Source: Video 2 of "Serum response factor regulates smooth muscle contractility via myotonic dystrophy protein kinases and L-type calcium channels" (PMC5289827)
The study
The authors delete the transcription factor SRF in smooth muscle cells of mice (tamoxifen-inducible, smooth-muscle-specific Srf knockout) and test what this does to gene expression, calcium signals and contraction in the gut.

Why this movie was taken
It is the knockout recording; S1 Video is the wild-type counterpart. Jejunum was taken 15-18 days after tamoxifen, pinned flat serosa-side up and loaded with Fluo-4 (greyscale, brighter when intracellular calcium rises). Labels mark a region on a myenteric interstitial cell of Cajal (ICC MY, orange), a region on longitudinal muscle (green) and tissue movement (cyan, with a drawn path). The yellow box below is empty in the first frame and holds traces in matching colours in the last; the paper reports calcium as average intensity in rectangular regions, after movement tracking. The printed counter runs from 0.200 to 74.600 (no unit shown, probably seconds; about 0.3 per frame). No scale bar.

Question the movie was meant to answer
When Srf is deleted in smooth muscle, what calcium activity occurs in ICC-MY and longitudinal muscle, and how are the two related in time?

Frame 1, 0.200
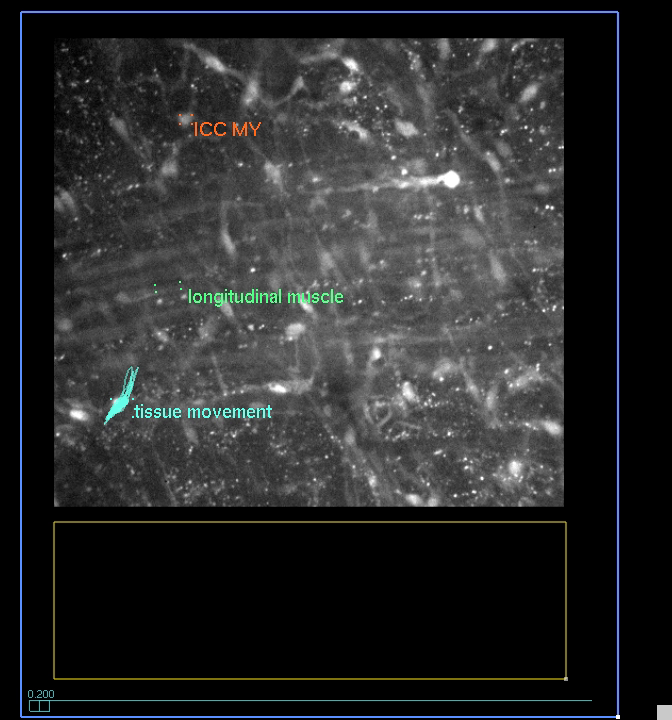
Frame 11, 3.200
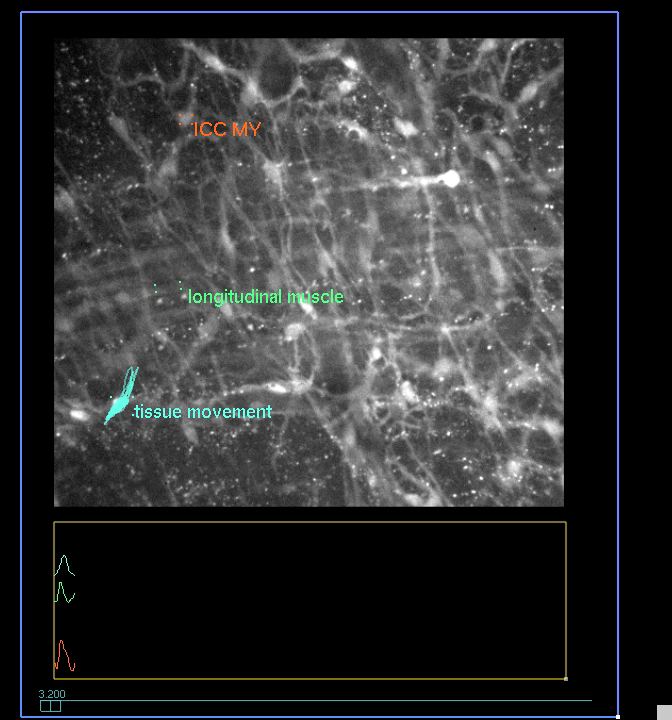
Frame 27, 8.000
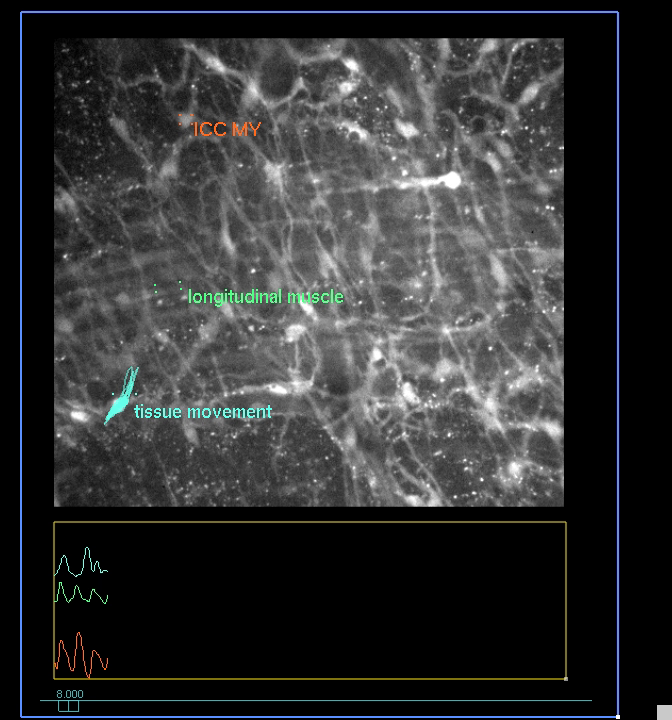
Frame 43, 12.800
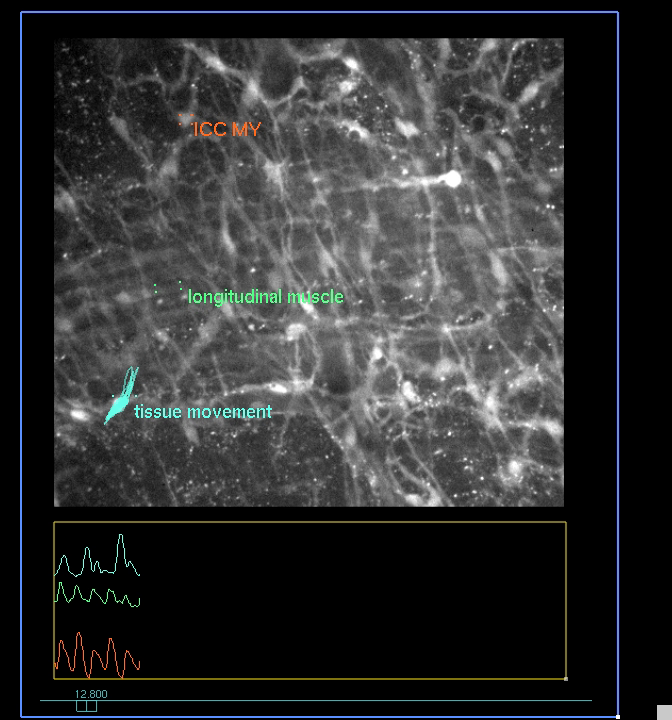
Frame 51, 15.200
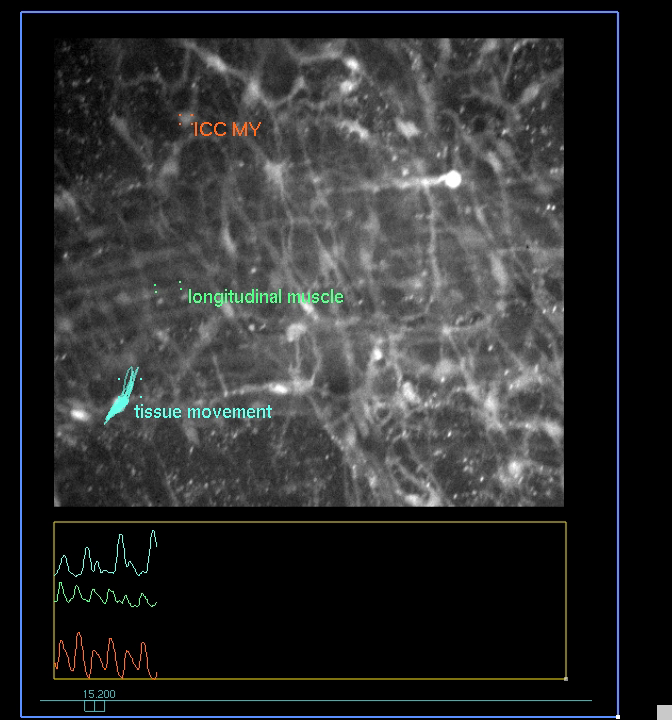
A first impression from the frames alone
The small oblique movement follows only every second pacemaker beat throughout. Seen: oblique movements recur about 4.7 apart, about 0.5 after calcium, on odd beats from the first to the thirty-first, although the network brightens almost equally on each beat and fires about every 2.35. The notes report movement on every beat in wild type. Inference: a stable 2:1 response, comparable in form to alternans, may arise in a layer whose recovery outlasts one slow-wave interval; a half-rate driver or contraction outside the field is also possible. Parity keeping phase for 31 beats argues against random failures.

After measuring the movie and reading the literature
Knockout gut moves on every second pacemaker beat
In one recording of jejunum lacking SRF in its muscle, the pacemaker network fired about every 2.35 s with nearly equal strength, but the tissue made its clear downward-left stroke after 15 of 16 odd beats and only 1 of 16 even ones; why it skips was not tested.

The tests that would name the cause cannot be run here: there is one knockout movie, no pacing and no view of the circular muscle. The only other knockout movement on record, Fig 4A, follows every beat. What follows is about this movie alone.

The pacemaker network lights up 32 times, every 2.35 s, about equally on odd and even beats. The wall does not move equally. The display is stabilised, but the authors' tracker box keeps the removed motion. It makes a down-left stroke after 15 of 16 odd beats and 0 of 15 even beats. On frames where the box is directly seen the count is 14 of 15 odd and 1 of 16 even, the exception being the last beat. Image blur, which ignores the tracker, separates odd from even without overlap for 31 beats. Residual sideways shift exceeds 0.7 px after 16 of 16 odd but also 5 of 15 even beats. The one wild-type movie shows that shift on 12 of 15 odd and 10 of 14 even beats, without alternation.

Even beats are not still, however. Five large up-right excursions, after beats 2, 4, 6, 8 and 26, peak up to 0.7 s before the next odd beat. The first reader took the tallest peaks for responses to odd beats because the drawn trace has no sign. The pattern is better called a half-rate movement cycle locked to the pacemaker.

Whether the muscle fires on every beat is not seen. The labelled muscle region cannot be told from surrounding glow. Muscle stripes double in contrast on each wild-type beat but do not rise after either odd or even knockout beats. Activation order of the network does not alternate. The right of the field stays brighter after odd beats; it grows with the motion, so focus or displacement is likelier, but alternating calcium in a buried layer is not excluded.

Muscle answering alternate slow waves, a second slower oscillator and a contraction outside the field all remain open; the excursions before odd beats favour the last two somewhat. Pump and file artefacts are unlikely. A genetic cause is not shown.

The paper's text, as far as read, does not mention this, though the movie's own trace plots it. Fig 4A already shows single knockout muscle cells skipping or alternating for a few beats, so the kind of event is known. New is only its persistence in tissue movement, in 1 knockout movie. Slower rhythms shaping contractions are known in normal gut.

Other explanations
1. Remote contraction or a separate half-rate oscillator. For: 5 of 5 large up-right excursions peak at or before an odd beat. Against: must stay locked for 31 beats. About 0.5; test (wider field, circular-muscle calcium) not possible here.

2. Pump, perfusion or drift. Against: parity survives beat intervals that vary by 7-9 frames. About 0.03; no cell-free control exists.

3. Tracker, codec or sampling artefact. Against: blur and residual shift do not use the tracker; about 8 frames per beat; residual shift in the wild-type file moves on both parities. About 0.03.

4. Alternating calcium. Mixed. Mean calcium has little half-rate power (0.008 of beat power), but that is ten times the background median of 0.0008. In the knockout 5.7% of pixels have an odd-even upstroke difference of |t| > 4, against 0.04% when parity is shuffled and 0% in wild type. The right half stays brighter on odd beats at +0.6 to +1.2 s (0.196 v 0.144 at +0.9 s, p 0.0025), alternating on nearly every pair of beats; left half equal. At onset it is small (p 0.19) and it grows with the displacement, so focus or displacement is the likelier cause; a simple illumination-shift model explains little (r 0.18). Real alternating calcium in a buried layer: about 0.2.

5. Random contraction failures. Rejected by parity (16 odd against 15-16 even beats).

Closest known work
Nearest: PMC5289827 (source; passages and Fig 4 opened): same tissue and question; brief alternate-beat skipping and large-small alternation in single knockout muscle cells. Differs: skipping lasts a few beats and the plotted knockout movement is 1:1. What is left as new: a movement-level 2:1 pattern lasting about 31 beats in 1 movie.
PMC3989585 (passages opened): a slow rhythm from deep pacemaker cells waxes and wanes the faster slow waves. Same: slower oscillator shaping successive contractions. Differs: normal gut, slow-wave amplitude changes, no strict 2:1 in the passages read.
PMC7817771 (passages opened): contractions at slow-wave rate grouped in minute and about ten-second rhythms; not every second beat.
PMC7806270 (passages opened): 1:1 pacemaker-to-muscle calcium and contraction in colon.
PMC4720888 (passages opened): Srf-knockout gut degeneration; no beat coupling in the passages read.
PMC10703907 (passages opened): contraction frequencies in mouse intestine; no 2:1 in the passages read.
PMC5894946, PMC4740389: seen in search only, not opened.

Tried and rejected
Labelled muscle region as evidence that muscle follows every beat: rejected, not separable from surrounding glow; muscle-stripe test works in wild type but shows no rise in the knockout, and its later odd-even difference (p 0.0001 at +0.9 s) coincides with blur. Median-subtracted box tracking lost the box at rest; replaced by a path-constrained fit and checked on dot-supported frames. Wild-type box fit not used. Automatic digitising of the drawn cyan trace had a wrong time scale; its peak times are discarded. Alternating activation direction: not found. Illumination-shift model: weak. Ten searches gave no recognised report of stable 2:1 gut movement; the search matches titles and abstracts only.

